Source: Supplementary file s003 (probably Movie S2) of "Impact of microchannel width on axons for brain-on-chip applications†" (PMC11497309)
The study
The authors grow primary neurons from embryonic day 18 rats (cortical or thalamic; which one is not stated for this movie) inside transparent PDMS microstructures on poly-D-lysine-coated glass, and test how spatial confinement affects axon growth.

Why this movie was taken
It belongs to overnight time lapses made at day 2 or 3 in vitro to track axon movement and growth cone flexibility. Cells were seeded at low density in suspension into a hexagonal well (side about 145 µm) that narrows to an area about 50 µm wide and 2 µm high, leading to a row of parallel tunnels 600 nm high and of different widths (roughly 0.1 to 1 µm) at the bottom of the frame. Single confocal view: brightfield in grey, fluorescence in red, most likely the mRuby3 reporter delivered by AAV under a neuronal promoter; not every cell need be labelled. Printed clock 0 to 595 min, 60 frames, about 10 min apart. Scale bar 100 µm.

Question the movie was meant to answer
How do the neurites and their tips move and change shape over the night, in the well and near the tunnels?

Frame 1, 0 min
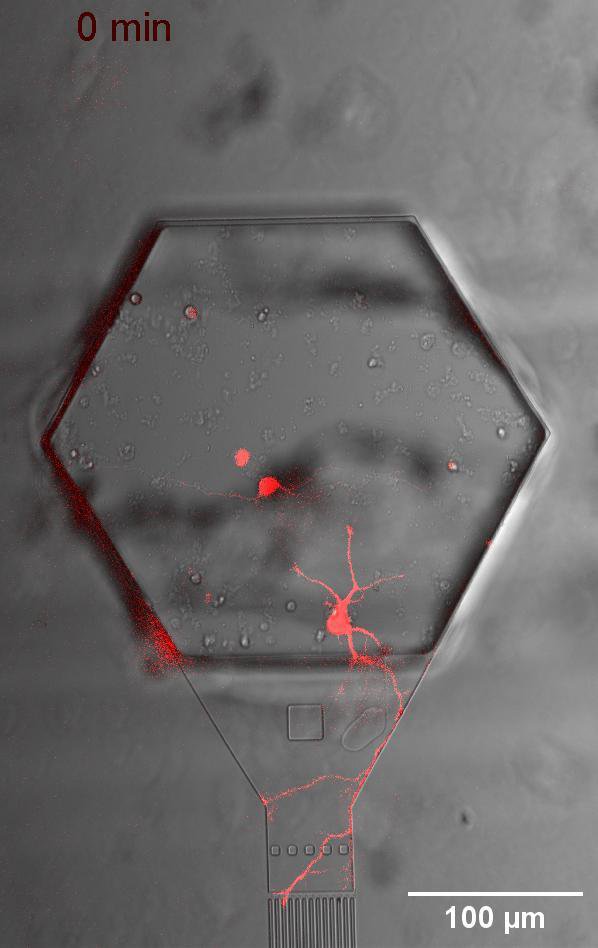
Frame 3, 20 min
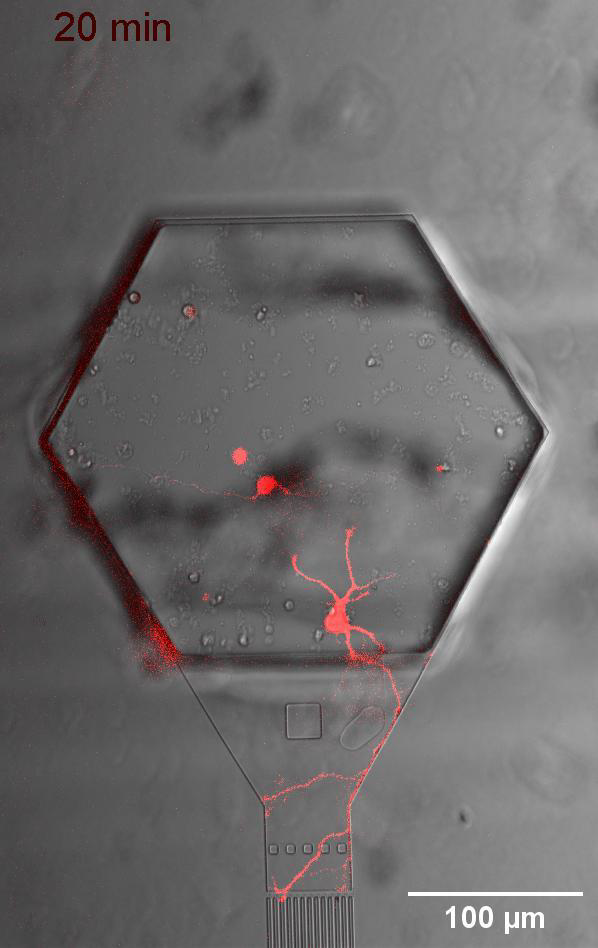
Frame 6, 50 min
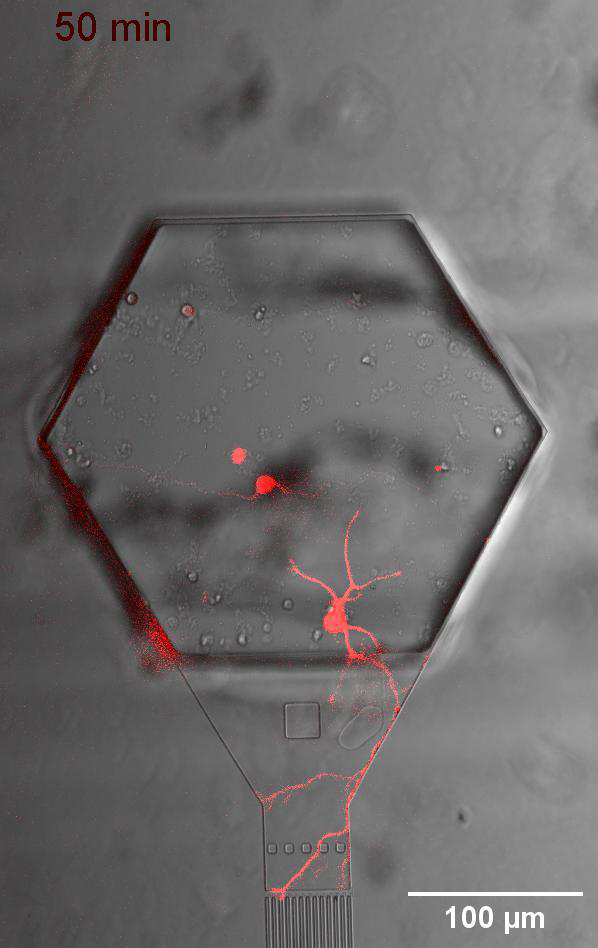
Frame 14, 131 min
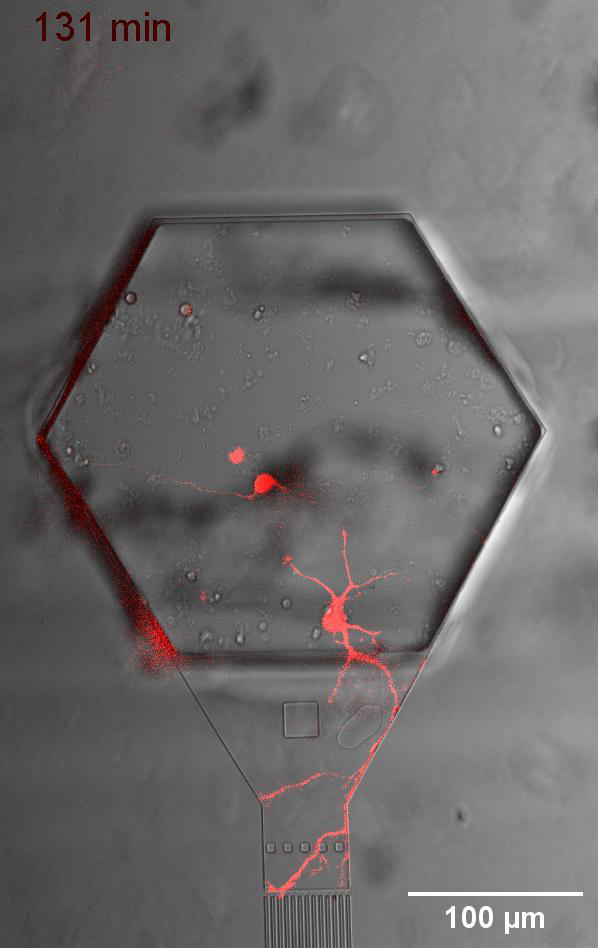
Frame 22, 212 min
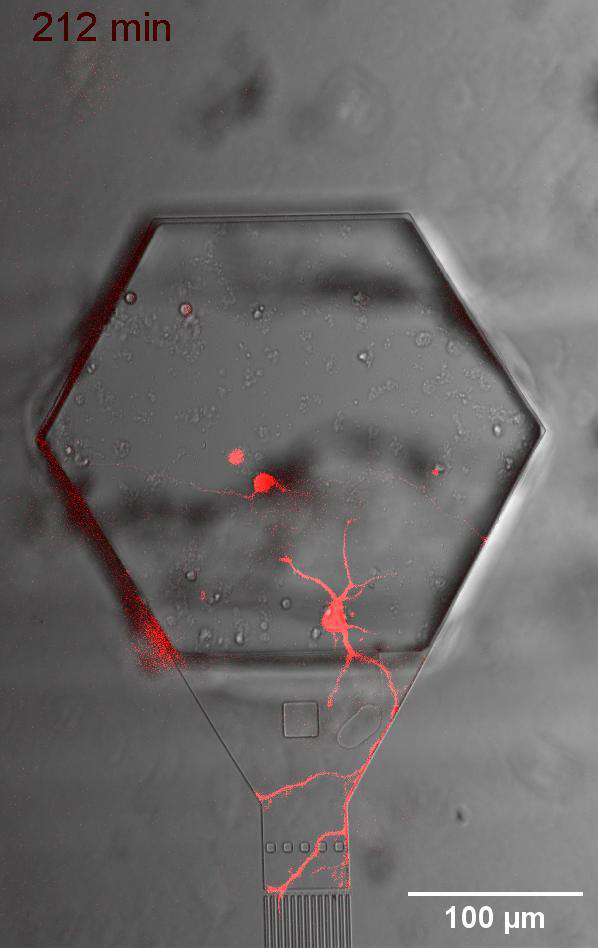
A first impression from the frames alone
Tunnel entry looks like a switch: nearly seven hours of held, fluctuating foothold, then rapid sustained growth in the same tunnel. The process inside is about 2 to 6 µm long to 131 min and fluctuates to a maximum near 15 µm until about 393 min, then gains at least 15 µm in about 20 min. It keeps returning to the same tunnel, and the sideways spread at the mouth shrinks as it commits. This fits a threshold rather than slow squeezing, for example stable microtubules entering, or enough adhesive wall contact for traction inside. That mechanism is inferred; the cytoplasmic reporter shows neither.

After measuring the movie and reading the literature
Axon stalls at tunnel; unconfined branch restarts too
One axon tip crept and wavered just inside a tiny channel for about 6.6 hours and then shot forward, but a branch of apparently the same axon, with no tunnel in front of it, also restarted within about 10 to 20 minutes, so the movie does not show that the tunnel flipped a switch.

What is not shown comes first. Nothing in this movie reports microtubules or adhesion, there is one axon, and the long stall appears in 1 of 3 movies. A threshold in the tunnel is therefore untested as a mechanism, and the measurable predictions of it came out badly.

The behaviour itself is there. With drift removed, the tip lay a median 5.4 µm past the mouth until 131 min, 10.9 µm until about 232 min and 13.2 µm until 393 min. It then went from 13.8 to 18.9, 24.6 and at least 31.5 µm in three frames, leaving the image at 424 min. It was a wavering creep rather than a held foothold. Compression pins many readings near 10.3 µm, and growth past the image edge cannot be judged.

No critical length is visible. The tip reached 15 to 20 µm at four frames and fell back, and the surge began from less. In s002 a tip retreated from 27.6 µm before succeeding; in s004 the axon went through in about one frame. The paper's drawing makes the narrow neck only about 1 µm long before a wider channel, so if it is to scale most of the wait was spent beyond the squeeze.

An unconfined branch, joined by continuous label to the same shaft, waited at the left funnel corner for 414 min, then ran up the open wall from 424 min, reaching about 78 µm by 595 min, with a clean control line. Its start is one or two frames from the tunnel surge. But of four axonal tips followed, only these two restarted: the downward tip at the left corner made short probes, and the right-wall tip stayed at the barrier. Nor was there a step in cell brightness. A cause shared by some branches is my leading reading at 40%, coincidence of independent pauses 30%, a local tunnel switch 22%. The comparison was made after looking, and the chance of one such match is at least about 8%.

The source paper reports slow entry followed by fast growth in s002 and a branching axon in several tunnels in Fig. 6B and S13, but not this stall or this branch. Long pauses ending in faster growth are known in Aplysia; the surge speed is ordinary for cortical axons; sister branches usually compete. What remains is one new example, and a joint restart worth counting in many wells. Tunnel width is uncertain, nominally 0.25 or 0.8 µm depending on orientation.

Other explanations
1. Independent pauses ending together by chance, no tunnel switch: about 30%. For: 2 of 4 tips did not restart, growth cones commonly pause, comparison made after the fact. Against: two stalls of about 7 h ending 10-20 min apart.
2. Local tunnel switch (microtubule entry or wall traction), the first reader's idea, with the left branch a coincidence: about 22%. For: abrupt acceleration after creep, bright bulb travelling down the channel at frames 42-44, fast in-channel growth in 3 of 3 movies. Against: 0 of 2 other movies repeat the stall, no critical length, an unconfined branch starts at the same time. Mechanism untested.
3. Geometry alone (fast once past the low, narrow block): about 6%. Against: by the schematic the tip was past it for hours.
4. Artefact: under 2% for the surge; compression does cause the clustered plateau values.

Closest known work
Nearest: PMC11497309 (opened), same device, slow entry then fast growth in s002. Left as new: a 6.6 h fluctuating wait in one more axon, and one unconfined branch restarting at nearly the same time.
PMC4870373 (opened): Aplysia growth cones pause typically over 3 h, then retract or form smaller ones; smaller ones grow faster. Differs: species, no tunnel, no joint restart.
PMC3871609 (opened): rat cortical axons in slices grow about 30 µm/h (9.5-46.7); stimulation pauses them for tens of minutes, then they resume.
PMC3911915 (opened): branches of one neuron usually compete, one growing as others stall; 2 of 4 tips staying put here is compatible with that.
PMC4805541 (opened): actin waves drive neurite bursts before axon formation; PMC5741660 (abstract only) disputes a growth boost.

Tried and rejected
Registration on the tunnel grating jumped by one period; replaced. Brightness-difference tip measure failed in empty tunnels. Tunnel width not readable in brightfield. Whole-cell step at the surge: none. Critical length: none. Axon-wide restart: only 2 of 4 axonal tips. The left-branch gap rule dropped some values; the farthest-signal measure fixed this. Ten searches (36 are the nine I used) found no joint restart of sister branches at tunnels; the index is open papers only, and older pausing work I recall did not appear.

